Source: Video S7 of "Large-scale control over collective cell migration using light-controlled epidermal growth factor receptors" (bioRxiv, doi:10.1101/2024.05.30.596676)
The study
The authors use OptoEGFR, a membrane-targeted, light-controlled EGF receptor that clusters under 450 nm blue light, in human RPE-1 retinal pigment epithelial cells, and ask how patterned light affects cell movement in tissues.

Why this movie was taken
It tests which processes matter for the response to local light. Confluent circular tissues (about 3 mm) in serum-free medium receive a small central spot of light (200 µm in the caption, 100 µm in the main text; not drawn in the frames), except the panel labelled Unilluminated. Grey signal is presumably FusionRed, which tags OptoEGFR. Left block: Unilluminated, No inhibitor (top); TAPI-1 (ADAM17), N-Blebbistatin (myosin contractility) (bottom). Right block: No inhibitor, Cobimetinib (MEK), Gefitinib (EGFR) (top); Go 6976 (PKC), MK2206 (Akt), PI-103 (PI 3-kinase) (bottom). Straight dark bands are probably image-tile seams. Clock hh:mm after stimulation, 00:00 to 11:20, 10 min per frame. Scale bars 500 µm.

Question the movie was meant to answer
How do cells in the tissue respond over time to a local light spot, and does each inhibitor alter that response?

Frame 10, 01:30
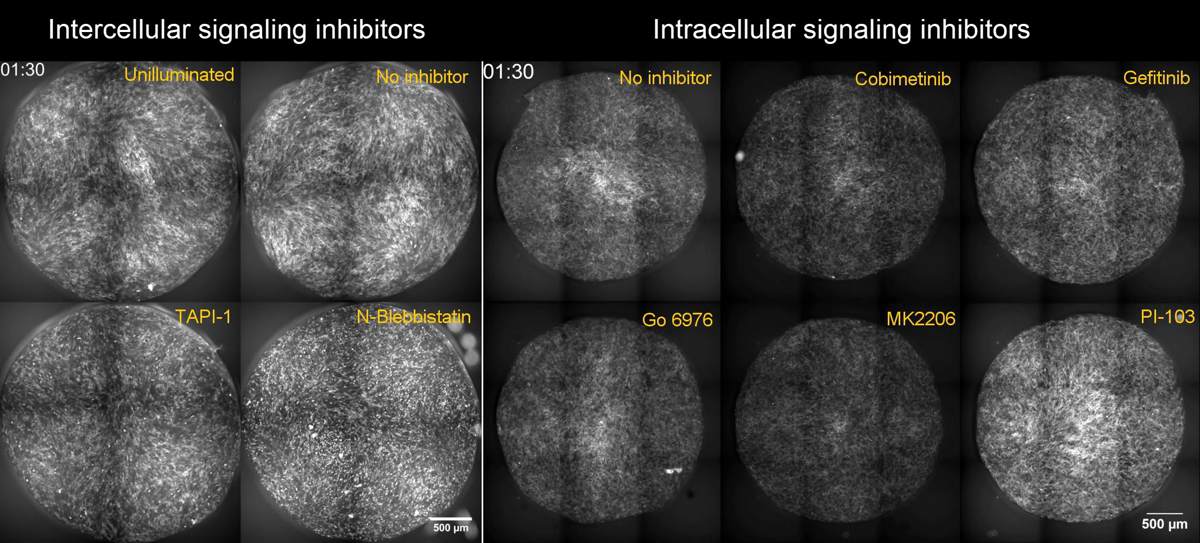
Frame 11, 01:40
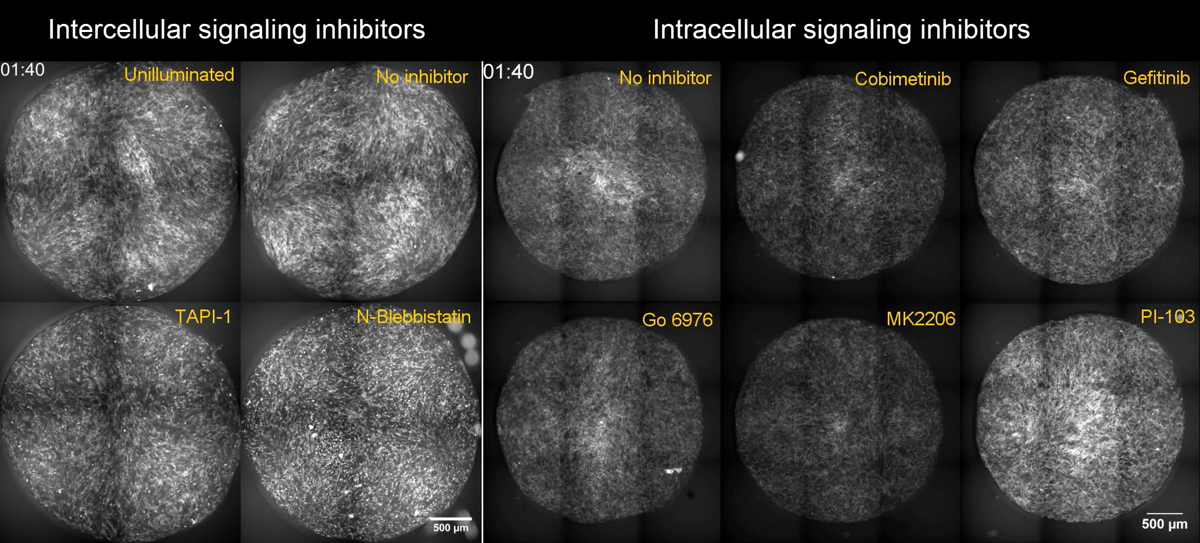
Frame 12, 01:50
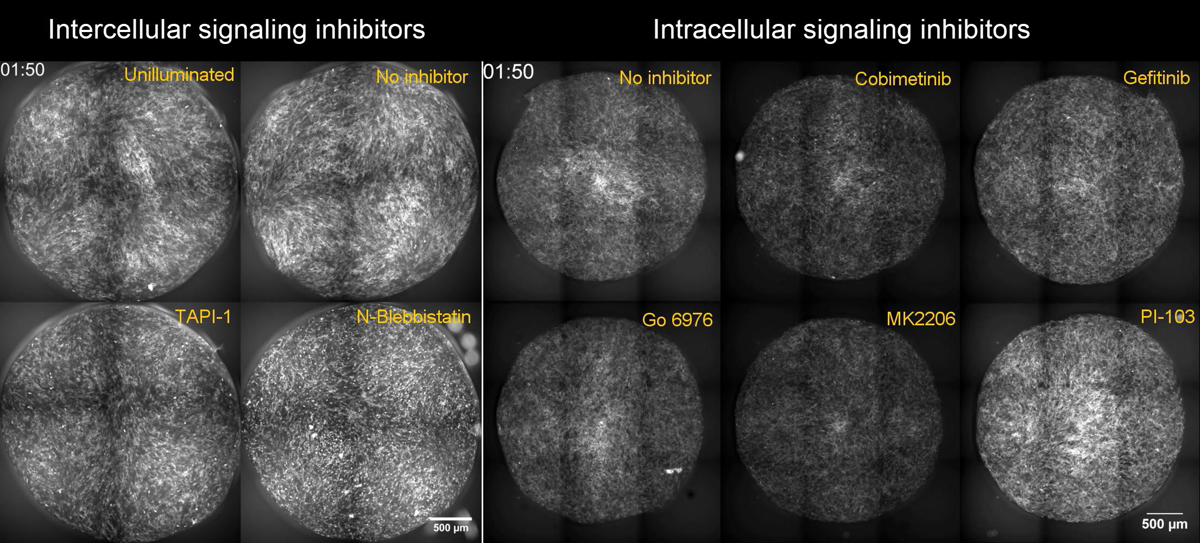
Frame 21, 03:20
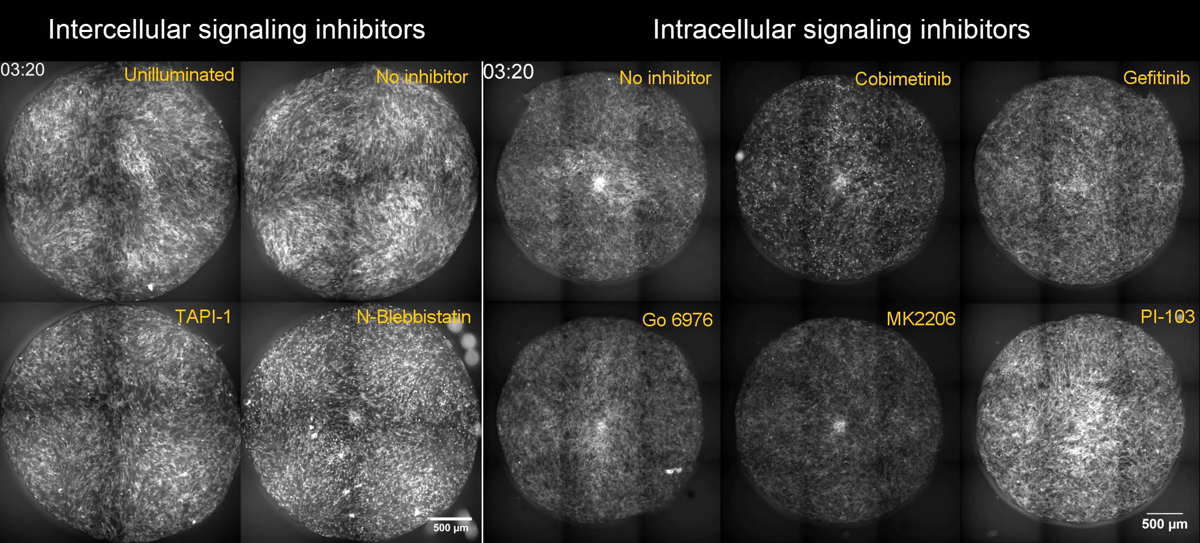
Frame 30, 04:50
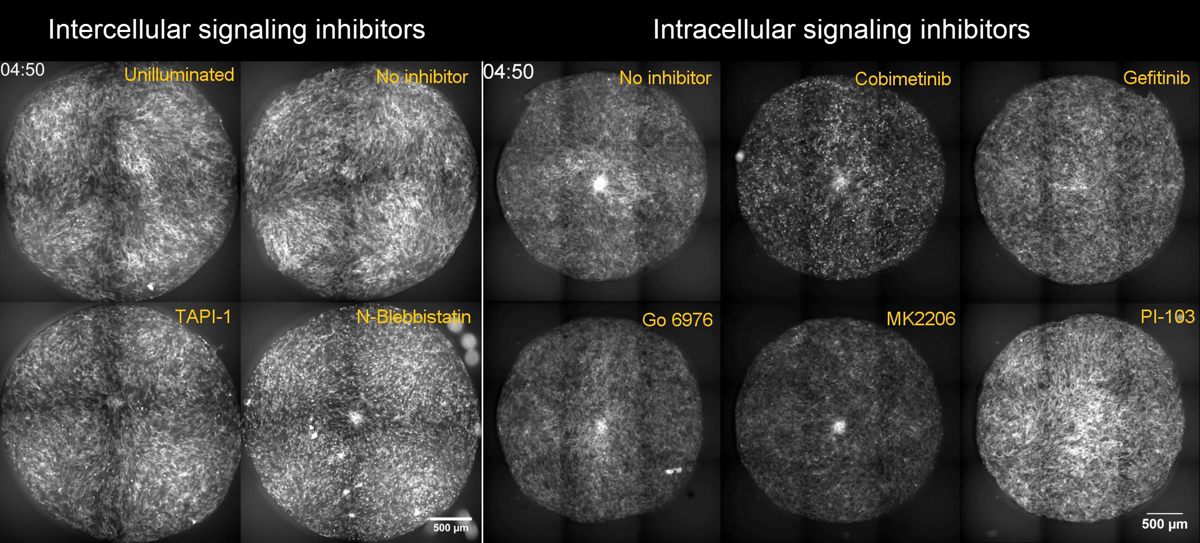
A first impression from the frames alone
PI 3-kinase inhibition removes the response, but Akt inhibition leaves a sharp, strong focus. Seen: PI-103 tissue forms no compact focus and shows no sustained inward drift, while MK2206 tissue builds one of the clearest foci. Established: PI 3-kinase also acts through Akt-independent effectors such as Rac activators, and PI-103 also hits mTOR. Inference: recruitment may run through a PIP3-to-Rac protrusion branch rather than Akt.

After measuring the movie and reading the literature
PI 3-kinase drug, not Akt drug, stops gathering
Cells that crowd into a small spot of light stopped doing so in the one tissue shown with PI-103, a blocker of PI 3-kinase and mTOR, but not in the one shown with the Akt drug MK2206, a contrast that the source paper already reports and plots.

The tests that would settle the mechanism are missing: phospho-Akt under MK2206, an mTOR-only drug, selective PI 3-kinase drugs, and a PIP3 or Rac test. None was found in the paper and none can be run on this movie. What can be checked is the contrast itself, and it holds.

A confluent sheet of RPE-1 cells with a light-controlled EGF receptor crowds into a lit spot. In the one MK2206 tissue, the centre brightens 2.6-fold against its surroundings, from about 01:10; in the one PI-103 tissue, the ratio stays within 0.97-1.03. The spot is not drawn, so the PI-103 disc was searched for any spot-sized brightening; none exceeded what gefitinib shows. Since several foci are clipped, motion was measured too. Flow near the centre was inward in 22 of 22 intervals for MK2206 and control, and in 12 of 22 for PI-103, whose centre ranked 124th of 341 sites. Artificial convergence implanted in the PI-103 panel was detected.

Some results limit this. PI-103 flow is very slightly inward late in the movie, so a small residue is possible, and Fig. S3 shows a small inward velocity in MCF10A. PI-103 tissue is the slowest overall, although Go 6976 tissue is equally slow and still forms a focus.

The likely explanation is that recruitment needs PI 3-kinase output but not Akt activity. This is inferred from drugs. The Methods table lists both at 5 uM and gives PI-103's target as PI3K/MTOR. The antibodies listed cover Erk, actin and GAPDH only, so Akt inhibition was not shown. A Rac branch fits established biology but is untested.

The paper states the result: MK-2206 leaves strong movement, and PI-103 alone among downstream drugs blocks it completely. Fig. 4F plots it, by caption order with N=3 and N=5, and Fig. 4G draws migration leaving PI 3-kinase separately from Akt. Fig. 5A repeats the PI 3-kinase cue. My estimates, about 4.1 um/h for MK2206, 2.9 for control and 0.2 for PI-103, are close to those bars.

The nearest other paper opened used the same drugs on glioblastoma cells, with cell-line-dependent slowing; BMP2 chemotaxis uses a PIP3 effector other than Akt. Nothing new remains beyond a list of missing controls. I score it low.

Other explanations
(1) mTOR (mTORC1/2) or other off-target block by PI-103 at 5 uM, about 20%: target listed as PI3K/MTOR; no mTOR-only drug. (2) MK2206 ineffective, so Akt still needed, about 10%: no phospho-Akt and no sign of drug action in the panel; against: 5 uM of an allosteric Akt1/2/3 drug, which depletes p-Akt in glioblastoma cells. (3) General freezing or toxicity, about 3%: PI-103 has the lowest mean speed (0.112 px/30 min), but Go 6976 is alike (0.114) and forms a focus. PI-103 could still slow cells in part. (4) Missed or misplaced light, about 2%: whole-disc and 341-site searches find none, which does not by itself exclude absent light; the paper's N=3 makes that unlikely. (5) Clipping, seams or bright background hide a focus: excluded for practical purposes by flow with implanted control.

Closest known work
Source preprint 10.1101/2024.05.30.596676 (opened): same movie, same result; left over are only the Rac and mTOR remarks, both untested. PMC6446411 (opened, passages): nearest other paper, same two drugs on glioblastoma cells; SNB19 wound closure down about 20% (MK-2206) and about 35% (PI-103), DK-MG strongly slowed by both; unstimulated tumour cells, no light recruitment. PMC4071339 (opened, passages): BMP2 chemotaxis of C2C12 needs PI 3-kinase and PIP3 via LL5beta; other receptor. Search abstracts only: PMC3597073, EGF migration of MDA-MB-231 cells blocked by Akt siRNA, the opposite for Akt; PMC10553818 and PMC4029798, PI 3-kinase optogenetics in HL-60 and Rac1 optogenetics in PC-3.

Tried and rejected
Rejected: off-centre PI-103 focus; early PI-103 transient (0-4 h flow +0.006); general freezing as sufficient cause; clipping; dependence on flow window. Not relied on: brightness ranking of foci. Corrected from my first draft: doses are available in the PDF table, not missing. Seven literature searches gave no earlier OptoEGFR tissue test.

